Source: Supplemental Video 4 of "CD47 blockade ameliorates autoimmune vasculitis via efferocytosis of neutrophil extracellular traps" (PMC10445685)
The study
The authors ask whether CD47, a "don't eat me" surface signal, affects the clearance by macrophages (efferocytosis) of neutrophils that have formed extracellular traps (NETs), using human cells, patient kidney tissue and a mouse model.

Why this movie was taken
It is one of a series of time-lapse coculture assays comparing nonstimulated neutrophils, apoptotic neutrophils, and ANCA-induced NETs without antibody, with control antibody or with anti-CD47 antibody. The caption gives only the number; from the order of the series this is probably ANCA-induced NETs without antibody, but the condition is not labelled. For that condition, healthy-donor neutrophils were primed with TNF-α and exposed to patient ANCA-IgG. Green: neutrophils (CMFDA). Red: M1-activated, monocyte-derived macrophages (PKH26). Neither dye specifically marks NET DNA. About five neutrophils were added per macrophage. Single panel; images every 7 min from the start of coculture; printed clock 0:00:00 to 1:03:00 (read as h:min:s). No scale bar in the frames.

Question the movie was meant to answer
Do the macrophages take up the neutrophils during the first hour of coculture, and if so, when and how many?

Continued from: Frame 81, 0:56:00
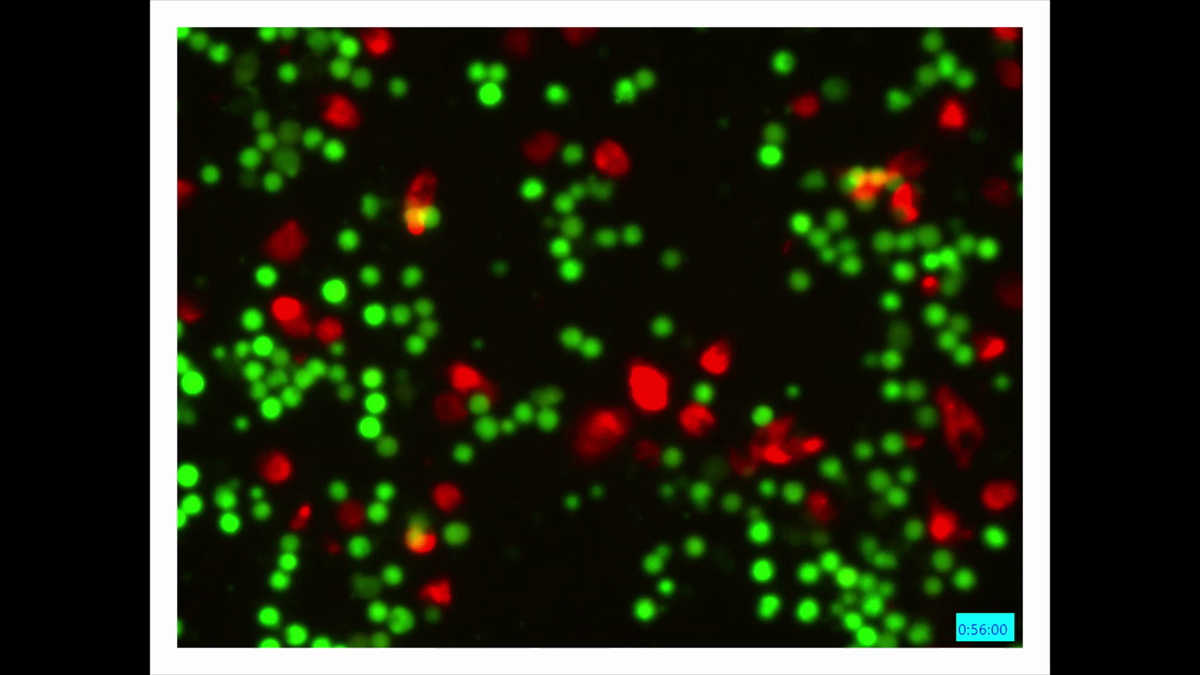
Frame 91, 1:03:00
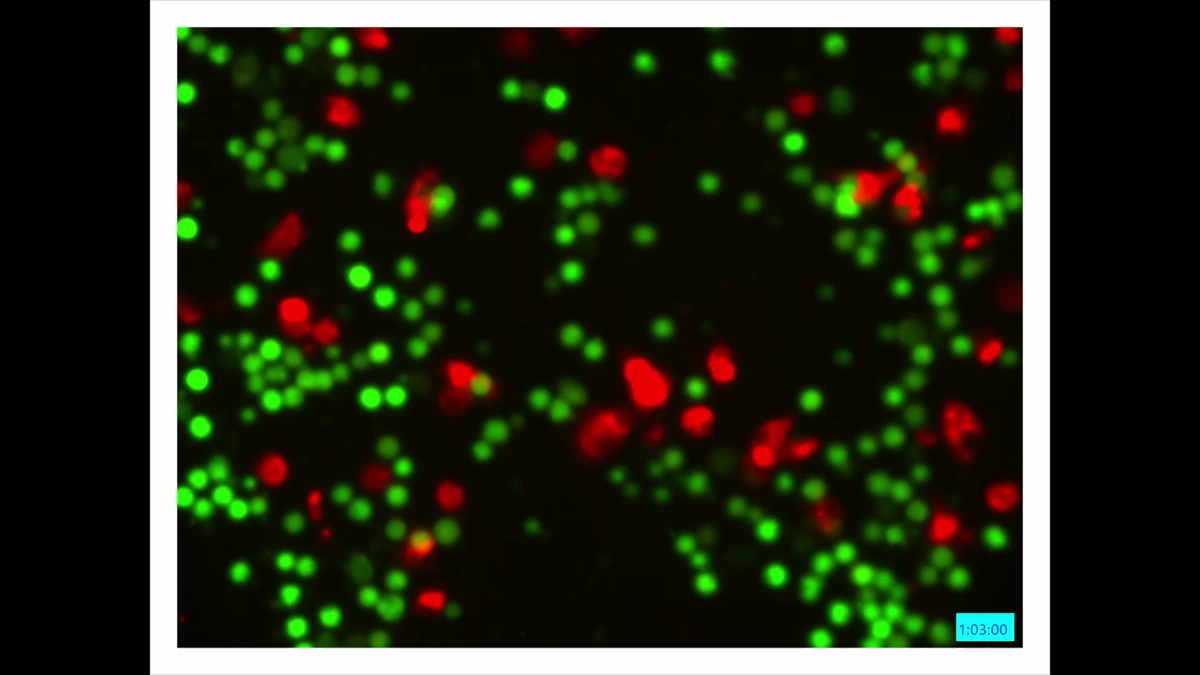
Most of the overlaps on the upper-right macrophage have come apart, so contact is common but stable uptake scarce at one hour. The upper body has lost its row of neutrophils: it is nearly free of CMFDA, while bright neutrophils sit at its edge and dimmer ones overlap a side process. Cups probably stayed open or relaxed, or the neutrophils lay on top; digestion is a poor explanation over seven minutes. The lower body, by contrast, still holds its faint, ringed patch. That patch has lost over half its signal since 0:35, more than most free neutrophils, so it may be an internalised neutrophil losing dye, although dimming and softer focus affect the whole field.

The small lower-left macrophage also keeps a neutrophil through repeated shape changes, now with less CMFDA protruding. The macrophage left of centre, whose tapering end had touched a neutrophil since 0:42, now overlaps it almost fully, the target having shifted most of a cell width toward the body. The upper-left macrophage has its neutrophil mostly at its flank, and the first candidate has no visible meal.

A few probable events therefore remain, none proven. Retained CD47–SIRPα inhibition could explain such low uptake, but only the comparison conditions can test it.

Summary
Macrophages clear dying neutrophils by recognising "eat me" signals and driving an actin-based cup around them; CD47 on the target restrains the cup through SIRPα. Here, macrophages touched many neutrophils but kept few. At 0:00 the two populations lay separate. From 0:07 to 0:14, one macrophage right of centre overlapped a bright neutrophil, which then sat outside; a dimmer one beside it faded within a membrane rim by 0:28. The branched macrophage at upper right, probably two cells, overlapped neutrophils from 0:21. Its upper body reached about three at 0:56 and had lost that row by 1:03, but its lower body kept a dim neutrophil inside its outline from 0:35 to the end while the dye faded. A small lower-left macrophage overlapped a neutrophil from 0:35 to the end. These last two are the best cases for uptake. The large central macrophage remodelled yet never captured its neighbours. Neutrophils in view roughly doubled by 0:42, so target supply did not limit uptake. Reversible contacts suggest that cups failed to close or neutrophils merely lay on top.

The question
The movie answers partly. Macrophages contacted neutrophils from 0:07, but sustained uptake was rare: about two probable events (upper right, lower body, and lower left, both from 0:35), with a few uncertain overlaps, including one left of centre at 1:03, among about 40 macrophages. CMFDA covered at most about 6% of the macrophage area (0:56). The same measure stayed at or below 1% in Supplemental Video 2 and reached about 19% in Supplemental Video 3, so this field is intermediate; those conditions are also unlabelled, each is one field, and neutrophil numbers differ. Nearly all neutrophils remained outside, and no clearance of the population is visible. Projection cannot separate engulfment from stacking, so no event is proven and an exact count is impossible. Low uptake fits CD47 inhibition, but this movie alone cannot show that.

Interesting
1. Neutrophils were spread as if at random at 0:00 but grouped beyond chance from 0:21 onward, leaving central areas sparse. They may be swarming or adhering through NET strands; settling or flow could also do this. Grouping is clear, its cause uncertain. Tracking with a DNA dye, DNase and leukotriene B4 receptor blockade, plus neutrophils alone, would test these causes.

2. Macrophages differed in engagement: the upper-right pair repeatedly met neutrophils, while the central cell ignored two neighbours that stayed nearly in place from 0:14 to 1:03. This could reflect differences in SIRPα or phagocytic receptors, or in targets. I am moderately sure of the difference. Confocal imaging with an actin reporter, a pH-sensitive target dye and subsequent SIRPα staining would test it.

3. From 0:49, several neutrophils at upper left became broad and dim, reaching about 1.6 times the width of neighbours while their edges stayed nearly as sharp, so defocus alone does not explain them. They are probably flattening or swelling and losing CMFDA, as in lysis or NETosis, without a macrophage nearby taking them up. Neutrophils flatten before NET release in other work (PMC10418979). I am fairly sure of the shape change and unsure of its cause. Z-stacks with an impermeant DNA dye and annexin V would distinguish these.

